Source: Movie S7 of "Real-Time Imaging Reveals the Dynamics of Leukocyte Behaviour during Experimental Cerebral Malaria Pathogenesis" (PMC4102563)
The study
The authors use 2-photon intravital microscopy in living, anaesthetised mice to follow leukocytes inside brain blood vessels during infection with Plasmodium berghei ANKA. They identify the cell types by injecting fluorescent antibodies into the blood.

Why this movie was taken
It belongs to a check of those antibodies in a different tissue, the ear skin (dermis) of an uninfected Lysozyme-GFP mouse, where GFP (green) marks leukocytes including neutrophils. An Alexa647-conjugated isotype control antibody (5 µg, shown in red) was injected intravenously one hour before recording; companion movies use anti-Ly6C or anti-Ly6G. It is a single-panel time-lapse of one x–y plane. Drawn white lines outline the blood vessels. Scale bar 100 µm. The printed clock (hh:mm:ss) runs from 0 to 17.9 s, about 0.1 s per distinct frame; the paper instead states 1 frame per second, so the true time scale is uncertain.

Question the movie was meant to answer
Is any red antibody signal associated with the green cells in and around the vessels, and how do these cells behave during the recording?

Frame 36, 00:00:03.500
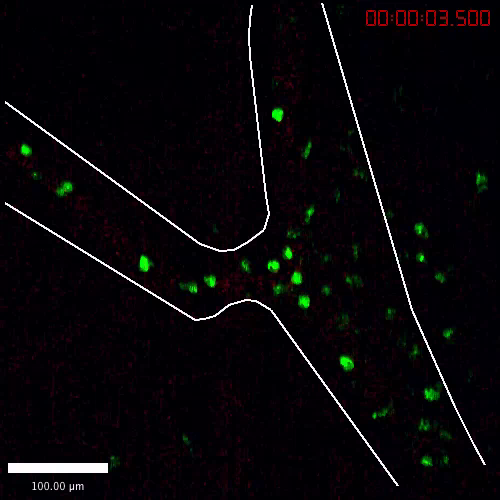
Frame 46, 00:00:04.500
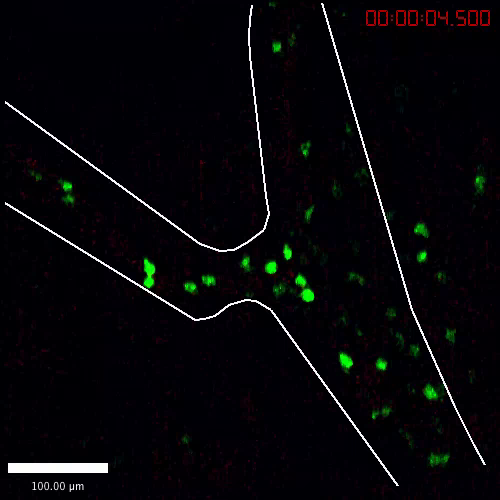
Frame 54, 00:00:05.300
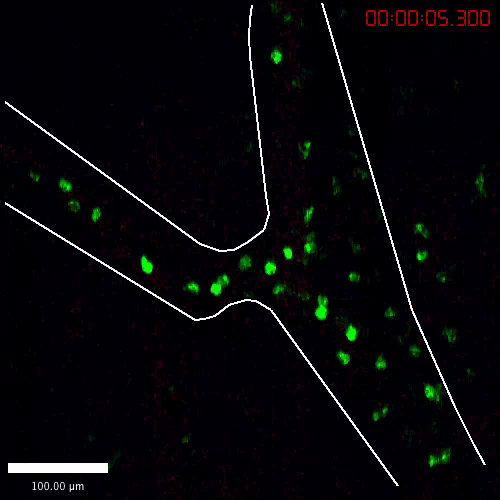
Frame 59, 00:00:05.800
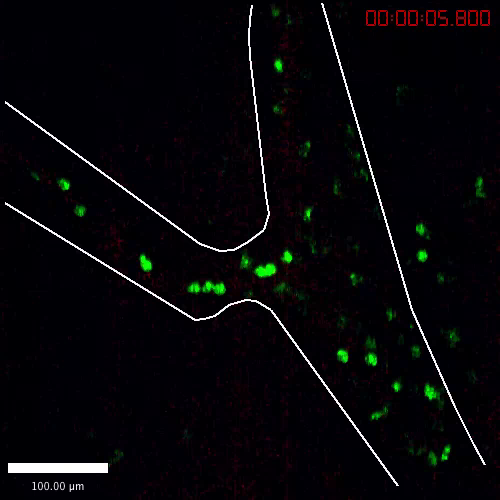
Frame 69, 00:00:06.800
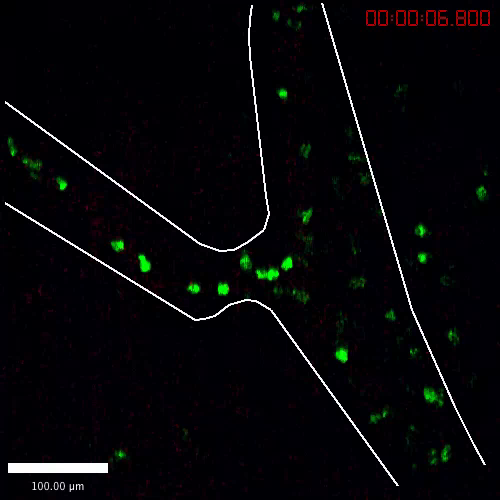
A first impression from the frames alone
A leukocyte beside the branch mouth takes an hourglass shape and passes its body mass outward across the drawn wall. Seen: the cell is compact near the edge of the plasma stream early on, then elongates and points at the drawn wall. At about frames 113-128 it looks like two lobes joined by a narrow waist. The waist seems to stay in nearly the same place while the lumen-side lobe shrinks and the outer lobe grows (frames 133-144). By frame 180 the cell centre is roughly 25 µm further out and most of the body lies beyond the line. Established knowledge: a cell squeezing through a fixed gap in endothelium, basement membrane or pericyte layer does this, and emigration takes minutes, which fits only if frames are about 1 s apart. Inference: it may be emigrating or passing a perivascular constriction. Emigration in uninfected skin would suggest baseline patrol or a response to ear mounting or imaging. The drawn line is wider than the perfused stream, so it may not be the endothelium.

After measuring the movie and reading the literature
A waisted immune cell crawls outward beside vessel
In the ear skin of an uninfected mouse, one green immune cell, probably a neutrophil, took an hourglass shape and shifted its body outward, but it already lay outside the visible blood stream when it came into view, so the movie does not show it leaving the blood and does not prove a fixed gap.

White blood cells leave vessels by pushing a front through a narrow opening and pulling the rest after it. The first reader thought one green cell did this beside a branch of an ear-skin venule in an uninfected mouse. No wall is labelled and there is no z-stack, so which barrier it crossed, if any, cannot be tested here. The test for a fixed opening also failed to single it out.

The shape change itself is real, in 1 of 11 slow cells measured. The cell becomes clear near frame 35, lengthens outward, and in frames 105-127 is two lobes joined by a waist. The inner lobe then empties into the outer; fluorescence lost inside matches that gained outside while the total stays roughly level. So it is one cell, not two. Lateral drift is far smaller than its 26-pixel path. Ten other slow cells held such a shape for at most 6 frames, against 24 here. The file is 180 frames played twice.

A fixed gap is only a possibility. The cell stays narrow at the waist position while its lobes are wider. But 6 of 8 control cells show as deep a dip in one width test, and 2 of 8 in a brightness-independent one. The waist also slips a few pixels. A crawling cell whose rear lets go late would look similar.

Departure from the blood was not seen. The plasma edge lies at y 273-275 in the first 30 frames. At frame 33, 86% of the cell's fluorescence is already beyond y 270, and 97% at frame 45. It came into view in place and partly from another depth. The drawn outline is much wider than the stream, so crossing it is not crossing endothelium.

The scale is mislabelled: a 100-pixel bar reads 100 µm in all three skin movies despite different magnifications, while Figure 3D captions an equivalent bar 60 µm and the brain methods give 0.6 µm per pixel. Travel is about 15 µm. One frame per second makes the speeds ordinary crawling, which is inference.

Neither of two companion skin movies shows such an event, but few slow cells are in them. The paper reports only rolling and staining. Late rear release by the same reporter cells in inflamed skin, pericyte exits, and low-level emigration in unstimulated exposed ear skin are published. What remains is one example, in a movie made for another purpose, of ordinary outward migration beside a venule.

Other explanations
1. Free crawling, front protrusion, late rear release, no fixed gap (about 35%). For: both width tests (6 of 8 and 2 of 8 controls dip as deeply); waist slips 252 to 256. Against: unusual 24-frame persistence, 1 of 11 cells.
2. Diapedesis from the lumen during the movie (about 10%). For: outward direction, start beside the stream. Against: 86-97% of GFP already beyond the plasma edge at frames 33-45; appears in place and from another depth. The vessel could be wider out of plane, which is why it is not excluded.
3. Luminal crawling in a vessel as wide as the drawn outline (about 5%). Against: plasma and fast cells do not fill that margin; the cell ends mostly beyond the line.
4. Two cells (about 3%). Against: one body before and after, matched loss and gain.
5. Focus or tissue drift as the whole cause (about 2%). Explains part of early brightening only; lateral drift too small.
The drawn overlay may create the faint notch near y 243 in frames 150-160, not the waist at y 253. Peaks reach 255 but few averaged pixels saturate.

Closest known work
NEAREST: PMC10431918 (opened in passages): Lyz2-GFP cells 1-3 h after intradermal IL-1β extravasate, elongate strongly and release the uropod late; it cites Hyun 2012 (not opened). Same reporter and late rear release; differs in stimulus.
PMC9672103 (opened): sub-endothelial crawling for about 20 min, then exit at preferred pericyte sites in TNF-stimulated tissue with labelled walls.
PMC3448630 (opened): neutrophils leave through pericyte gaps and low-expression basement-membrane regions in IL-1β cremaster.
PMC3581585 (opened): unstimulated, surgically exposed ear dermis has minimal but nonzero leukocyte extravasation, and 17 ± 9 µm/min motility.
Left as new: only a single unlabelled-wall example, in nominally uninflamed ear skin, of a 24-frame two-lobed stage with measured mass transfer. PMC6250837 was a search hit only.

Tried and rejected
Fixed-gap test by maximum width along the path: not discriminating; 6 of 8 controls dip as deeply, 2 of 8 in the brightness-independent repeat. I had rated the narrow gap at 65% before; lowered to 45%. Duration of the two-lobed profile does separate the target, but was chosen after seeing the event. First lobe table had a line background of about 835, removed in a check. First drift script failed, redone. Left-branch rolling kymograph corrupted by the drawn line, so no rolling speed is quoted. Plasma edge after frame 60 is less certain because red dims. Second half of the movie rejected as a replicate: it is a loop.

